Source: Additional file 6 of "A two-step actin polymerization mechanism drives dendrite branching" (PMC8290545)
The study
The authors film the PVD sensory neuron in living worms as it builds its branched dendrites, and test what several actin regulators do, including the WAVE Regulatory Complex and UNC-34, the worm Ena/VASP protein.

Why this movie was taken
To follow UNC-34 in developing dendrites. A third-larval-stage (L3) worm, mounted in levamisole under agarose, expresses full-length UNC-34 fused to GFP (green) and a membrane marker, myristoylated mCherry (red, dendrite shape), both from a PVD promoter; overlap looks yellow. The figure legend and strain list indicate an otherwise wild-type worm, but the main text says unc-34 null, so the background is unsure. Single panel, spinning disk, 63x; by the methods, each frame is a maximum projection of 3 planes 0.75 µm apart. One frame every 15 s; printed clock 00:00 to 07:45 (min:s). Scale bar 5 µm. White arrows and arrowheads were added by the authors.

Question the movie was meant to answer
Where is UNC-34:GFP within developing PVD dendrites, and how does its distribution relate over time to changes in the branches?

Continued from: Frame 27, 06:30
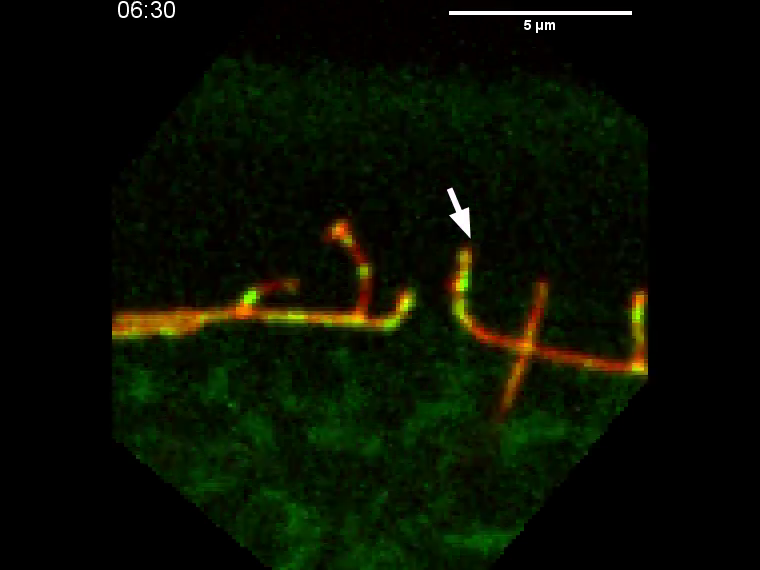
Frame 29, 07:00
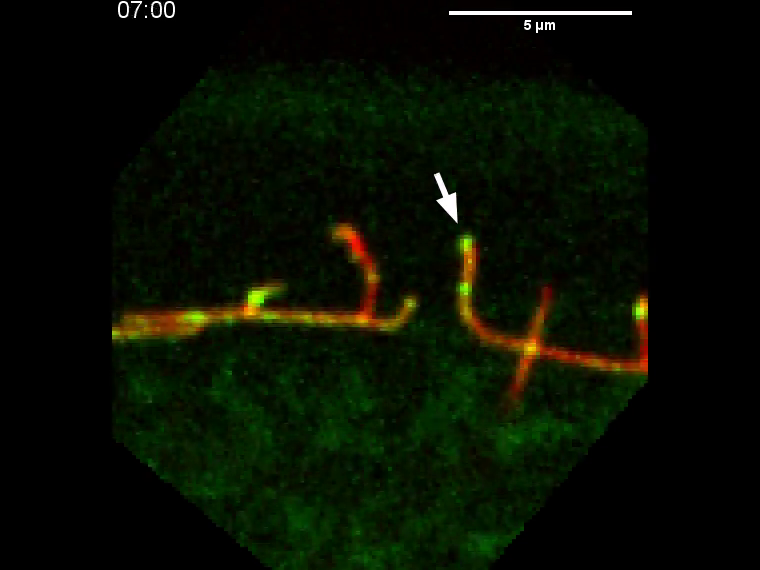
Two branches now diverge: the first arrowed tip keeps growing with UNC-34 at its end, while the short left side branch withdraws despite dense UNC-34 near its base. At 06:45 UNC-34 had largely left the arrowed tip's mid-shaft and capped its end. By 07:00 the tip had gained roughly 0.3 µm overall, mostly after this recapping, and still held UNC-34. UNC-34 probably elongates barbed ends there, so trailing behind growth, as at 06:30, is only one phase. The bulge I noted beside that patch has flattened without branching, although a UNC-34 spot remains nearby.

The left side branch shortened by about 0.6 µm, mainly after 06:45, when UNC-34 stretched up from its base and a small spot marked its tip. By 07:00 the dense patch sat near the base, so UNC-34 held there does not prevent withdrawal. Changed tissue texture suggests refocusing, which could exaggerate the loss.

The upward branch from the crossing has lost another 0.2 µm, with almost no UNC-34 in its upper half. UNC-34 left the opposing tip and partly returned as that end drew back by about 0.1–0.2 µm.

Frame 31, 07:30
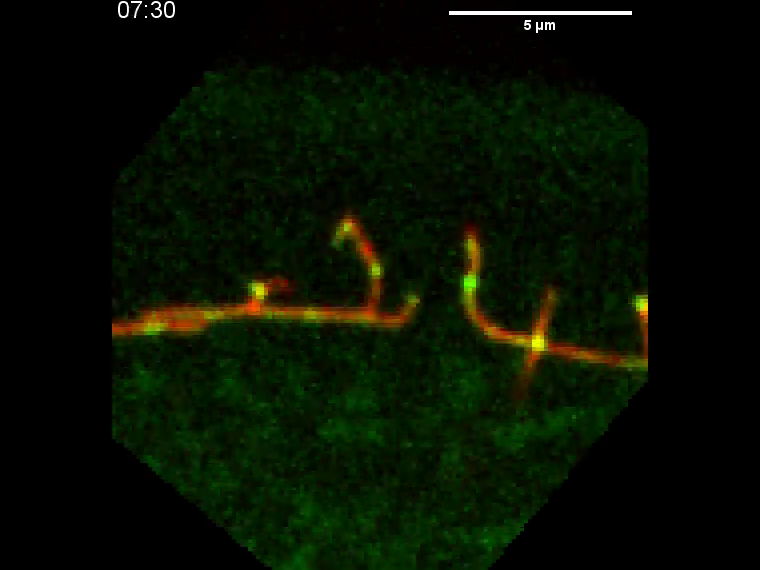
UNC-34 is pulling back from branch ends while the branches mostly hold their length. At the first arrowed tip it faded from the end by 07:15 and spread from mid-shaft to bend. By 07:30 it had condensed into one bright spot about 1.6 µm behind a mostly membrane-marked end. That spot brightened where it already sat at 07:00, so local recruitment fits better than the tip patch sliding rearward, though both could contribute. The tip gained at most 0.1–0.2 µm, so its growth has slowed with UNC-34's departure; the order cannot be resolved.

The short left side branch has stopped withdrawing. UNC-34 has shrunk to a compact patch near its base, leaving a membrane-marked end that curves over at roughly constant length. UNC-34 is thus not needed in visible amounts at the tip to hold it, at least for 30 s.

The hooked branch's end has turned back toward the shaft with UNC-34 along it, perhaps as actin grows there, without clear net lengthening. UNC-34 also brightened mid-branch and at the crossing, with no new branch.

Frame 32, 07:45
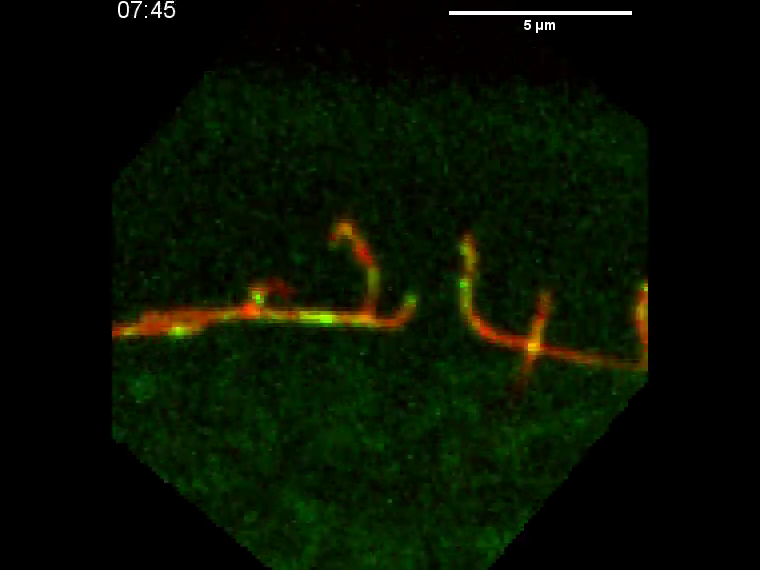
UNC-34 is dispersing from branches and gathering in the shaft, while nearly every branch keeps its length. The bright spot in the first arrowed tip has weakened and spread toward the bend, and some UNC-34 remains nearer the end. Allowing for a small shift of the tissue, this tip has stopped growing.

Between the left side branch and the hooked branch, a faint UNC-34 signal has become a bright stretch roughly 1 µm long, with no protrusion. This thin part of the shaft brightened briefly before, at 02:15, 03:15, 05:30 and 06:30, each time without a branch, so it may repeatedly collect UNC-34, perhaps on transient actin. It is not the patch seen at 03:45, which lay on the swelling on the other side of the left branch. The movie ends before any outgrowth could be tested.

UNC-34 has also thinned at the crossing, the hooked branch's end and the left side branch, without withdrawal. Across the movie, local accumulation often accompanies or precedes extension, but neither guarantees growth nor is needed at visible levels to hold a branch for tens of seconds.

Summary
PVD builds its dendrites by trial and error: side branches extend, pause and withdraw along a stable shaft. Actin polymerisation probably drives extension, with UNC-34 elongating filaments and opposing capping, though actin is not labelled. UNC-34 relocates among tips, branch bases and shaft within 15–30 s, faster than most branches remodel. The first arrowed tip gained about 0.3 µm by 01:00, lost about 0.5 µm by 03:00, then grew in bursts (04:00–05:00, 06:15–07:00) with a 0.5 µm withdrawal between them (05:00–05:45), ending roughly 1.1 µm longer. The short left side branch shortened by 00:45, grew slightly by 01:30 and was almost flat by 02:45. UNC-34 gathered there at 03:00–03:15, before a new stub at 03:30. That branch lost length until 04:15, grew about 1 µm between 04:45 and 05:15, lost about 0.6 µm by 07:00, then held. The upward branch from the crossing gained about 0.7 µm (04:00–05:15) and lost it again by 07:45. The longest side branch hooked at 03:30 with little further net growth. The facing dendrite end forked at 05:15 and was single again by 05:45.

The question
The movie answers location clearly and the relation to branch change partly. UNC-34 forms transient patches at tips, branch bases, bends and shaft (00:00, 01:45, 03:45, 07:45). It preceded outgrowth at the left branch site (03:00–03:30) and the fork (05:00–05:15), and marked the growing arrowed tip (04:00, 07:00). Yet it often trailed the advancing end (03:45, 05:00, 06:30), capped tips that were not growing or were shortening (00:45, 01:45–02:45, 05:45), and was dense near the base during withdrawal (07:00). The upward branch grew with little UNC-34 (04:15–05:00). At the arrowed tip, UNC-34 in the last 1.4 µm correlated modestly with growth over the next 15 s (rank correlation 0.42, 31 steps) but not over the previous 15 s (−0.10); scaled to membrane signal the link was weaker (0.34), and the upward branch showed no clear link. The relation is thus a loose association, not a rule. Sampling every 15 s, thin projections, refocusing and the uncertain genetic background limit it, and nothing here tests causation.

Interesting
1. The left side branch regrew where it had withdrawn, after UNC-34 regathered (02:45–03:30). A retained actin or receptor cue could mark the site; in fly sensory neurons, actin patches prefigure new branches [PMC6168249]. Moderate confidence, from one event. Imaging UNC-34 with an actin marker and DMA-1 over many withdrawals would test whether regrowth sites exceed chance.

2. UNC-34 collected without protrusions at two separate shaft sites: a swelling on one side of the left branch, which held it for most of the first 5 min (brightest patch 03:45), and the thin shaft on the other side, which flashed repeatedly (02:15, 03:15, 05:30, 06:30, 07:45). They may be actin patches lacking a partner such as WAVE. The patches are clear; their cause is a guess. Faster imaging with WAVE and actin markers, and wve-1 mutants, could test this.

3. The facing ends stayed about 0.9–1.2 µm apart, except when the sideways protrusion narrowed the gap to 0.7 µm at 05:15; it was lost within 30 s without visible contact. The arrowed tip shortened in the same period. This may be self-avoidance; in other work UNC-34 is needed for contact-induced retraction of tertiary dendrites, alongside the myosin NMY-1, but not for their outgrowth [PMC6605669], so it might serve both growth and withdrawal. Low confidence. Deeper, faster stacks in unc-6, unc-40 and unc-34 mutants, or ablating one tip, would help.

